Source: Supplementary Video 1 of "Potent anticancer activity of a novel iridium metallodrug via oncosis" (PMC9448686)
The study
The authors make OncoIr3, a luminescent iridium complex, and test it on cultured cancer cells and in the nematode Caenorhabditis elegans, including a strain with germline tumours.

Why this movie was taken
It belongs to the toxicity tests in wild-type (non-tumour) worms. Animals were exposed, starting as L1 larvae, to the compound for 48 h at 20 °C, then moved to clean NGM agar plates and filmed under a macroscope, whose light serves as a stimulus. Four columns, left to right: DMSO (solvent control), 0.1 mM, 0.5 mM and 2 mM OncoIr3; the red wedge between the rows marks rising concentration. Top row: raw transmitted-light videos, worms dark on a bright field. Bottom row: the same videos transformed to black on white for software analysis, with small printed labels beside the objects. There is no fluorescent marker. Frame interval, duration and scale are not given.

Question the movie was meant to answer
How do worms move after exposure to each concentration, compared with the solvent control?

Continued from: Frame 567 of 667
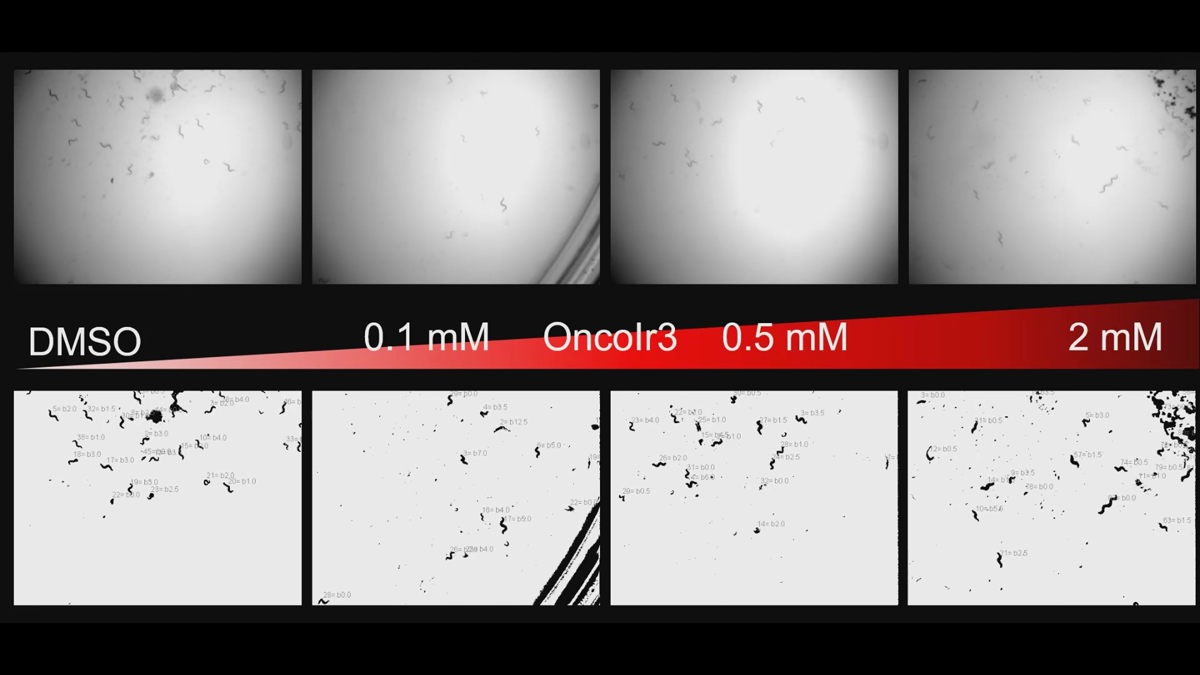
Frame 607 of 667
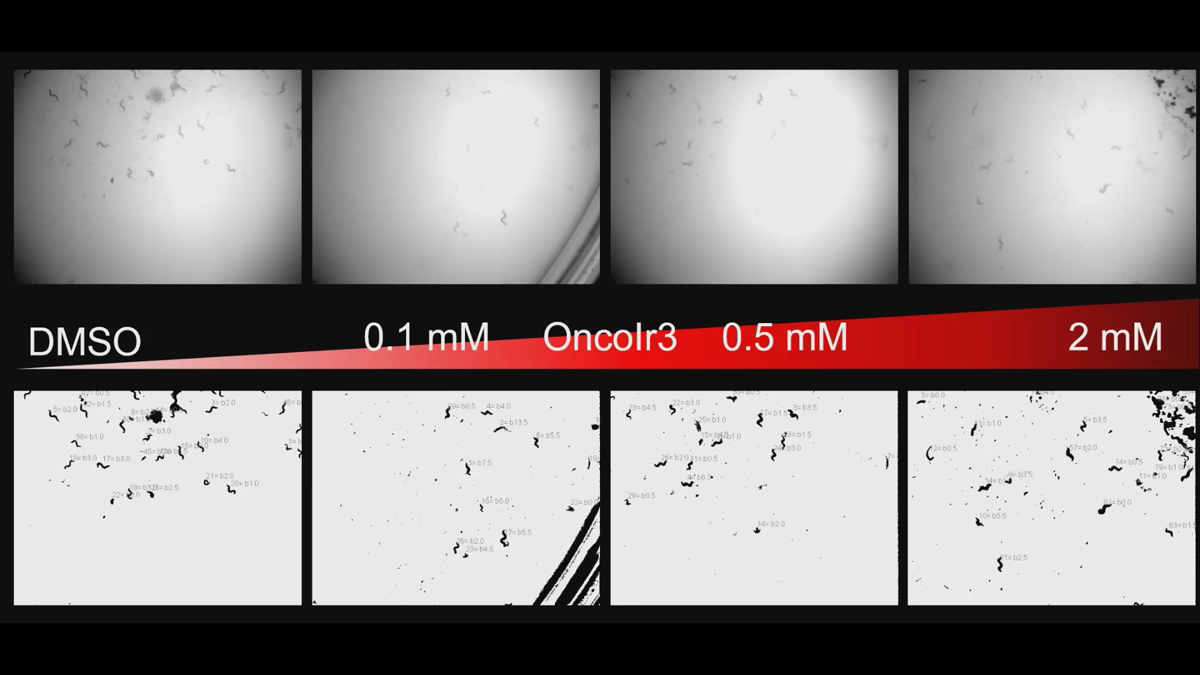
Worms at 0.1 and 0.5 mM keep turning alternating muscle contraction into slow travel this late in the recording. At 0.1 mM, the thick worm slides a fraction of a body length with its S-bends intact (about b5.0 to b5.5), the slender one beside it reaches b5.0, and two others shift along their own headings, each adding half a bend. Nearby, a compact worm opens into an S, so its shortened muscle relaxes again, and another leaves the field. The arched object reaches b13.5 without travelling.

At 0.5 mM, the formerly merged pair separates further and its new label reaches b0.5, consistent with continued movement after the tracking reset. Another worm gains a full bend, while one compact, stationary object stays at b2.0.

At 2 mM, the long wavy outline shortens steadily as one of its two worms slides along the other until they largely overlap. That takes propulsion by at least one of them, although the shared label stays at b0.0. Other 2 mM worms typically shift about a third of a body length, close to the DMSO controls here, without slowing relative to them.

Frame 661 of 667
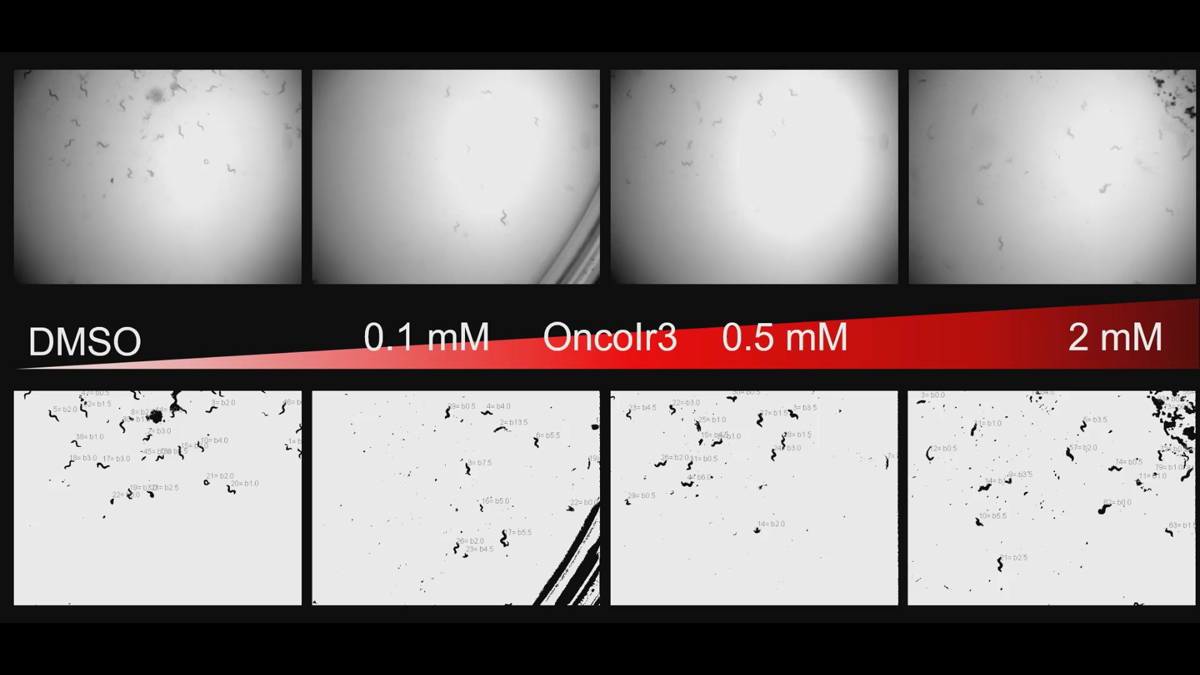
No worm at any dose changes posture, place or bend count over this interval, because the recording has ended and the last image is held on screen rather than the animals stopping. Comparable earlier intervals showed bending and travel in every group, and nerve or muscle failure would not halt DMSO controls and all three treated groups at once. The arched object also stays at b13.5, although its count has usually climbed without travel. The stillness therefore says nothing about paralysis, fatigue or recovery.

The evidence on movement thus ends at about frame 607. Up to then, worms exposed from L1, including those at 2 mM, could alternate contraction and relaxation, turn and travel, so their motor circuit and muscle remained functional. Typical travel was greatest at 0.1 mM, somewhat less at 0.5 mM, less again at 2 mM, and least in the controls. No dose therefore slows worms below solvent, although the trend among the treated groups leaves room for a modest effect of dose. Contacts, debris and tracking resets make the counts a poorer guide than the travel itself.

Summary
*C. elegans* crawls by passing bends along its body. Excitatory cholinergic and inhibitory GABAergic motor neurons alternate contraction and relaxation between the two muscle sides, and the resistance of the agar turns the wave into thrust. At frame 1, worms at every dose hold curved postures. By frame 43, all groups are crawling, so exposure from L1 has not abolished nerve or muscle function. Worms repeatedly curl tightly and reopen at a new angle, as at 0.1 mM (frames 77–183 and 257–343) and 0.5 mM (frames 383–487); controls curl too. Contracted muscle therefore relaxes again, and these are probably reorienting turns, which untreated worms also make on bare agar (PMC5030097). Travel continues in every group to frame 607. At 2 mM, several worms cover five or more body lengths, while most controls end within two body lengths of their start and the best manage about four. After frame 607 the last image is held.

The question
The movie answers this largely, for one plate per dose. Worms at all three concentrations keep crawling, bending and turning, and none is slower than the solvent control. In tracks of moving worms, the typical advance over about 50 frames was 0.3 body lengths in DMSO (16 tracks), 0.9 at 0.1 mM (12), 0.75 at 0.5 mM (19) and 0.6 at 2 mM (20). Impaired GABA transmission slows crawling in other work (PMC7986531), so travel at or above control level argues against a gross motor defect. The decline from 0.1 to 2 mM could be a mild effect of dose, but the control is the slowest group, so it is not simple progressive toxicity. Time and scale are missing, equal capture rates in the four clips are assumed, and contacts reset the counts. The arched 0.1 mM object reaches b13.5 with no clear worm beneath it in the raw video.

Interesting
1. All treated groups travel further than controls. This could mean mild arousal or avoidance, but plate differences could also explain it. Crowding alone is a weak explanation, because about as many objects were tracked at 2 mM as in DMSO. Leftover food near the dark patches in DMSO is a guess; worms slow on bacteria (PMC13401234). Confidence that this clip differs is moderate; that the drug causes it, low. Blinded replicate plates with matched density and no food, with and without the light stimulus, would test it; *lite-1* mutants would show whether light sensing contributes.

2. Worms at 2 mM are not obviously shorter than controls after exposure spanning larval growth, so feeding and development may be largely preserved. Confidence is low to moderate, because thresholding distorts size and the scale is unknown. Body length, vulval stage, pharyngeal pumping and internal iridium would test it, the last checking that the drug entered.

3. A few worms stop in every comparison that matters: one worm-shaped DMSO animal never moves, and one 0.5 mM worm crawls about two body lengths, then rests from about frame 123 to the end. They could be resting, impaired or dead. The C-shape at 2 mM, which another worm crawls off, and the dense compact object in DMSO are more likely debris. Confidence is low. Gentle touch and higher magnification would distinguish these.

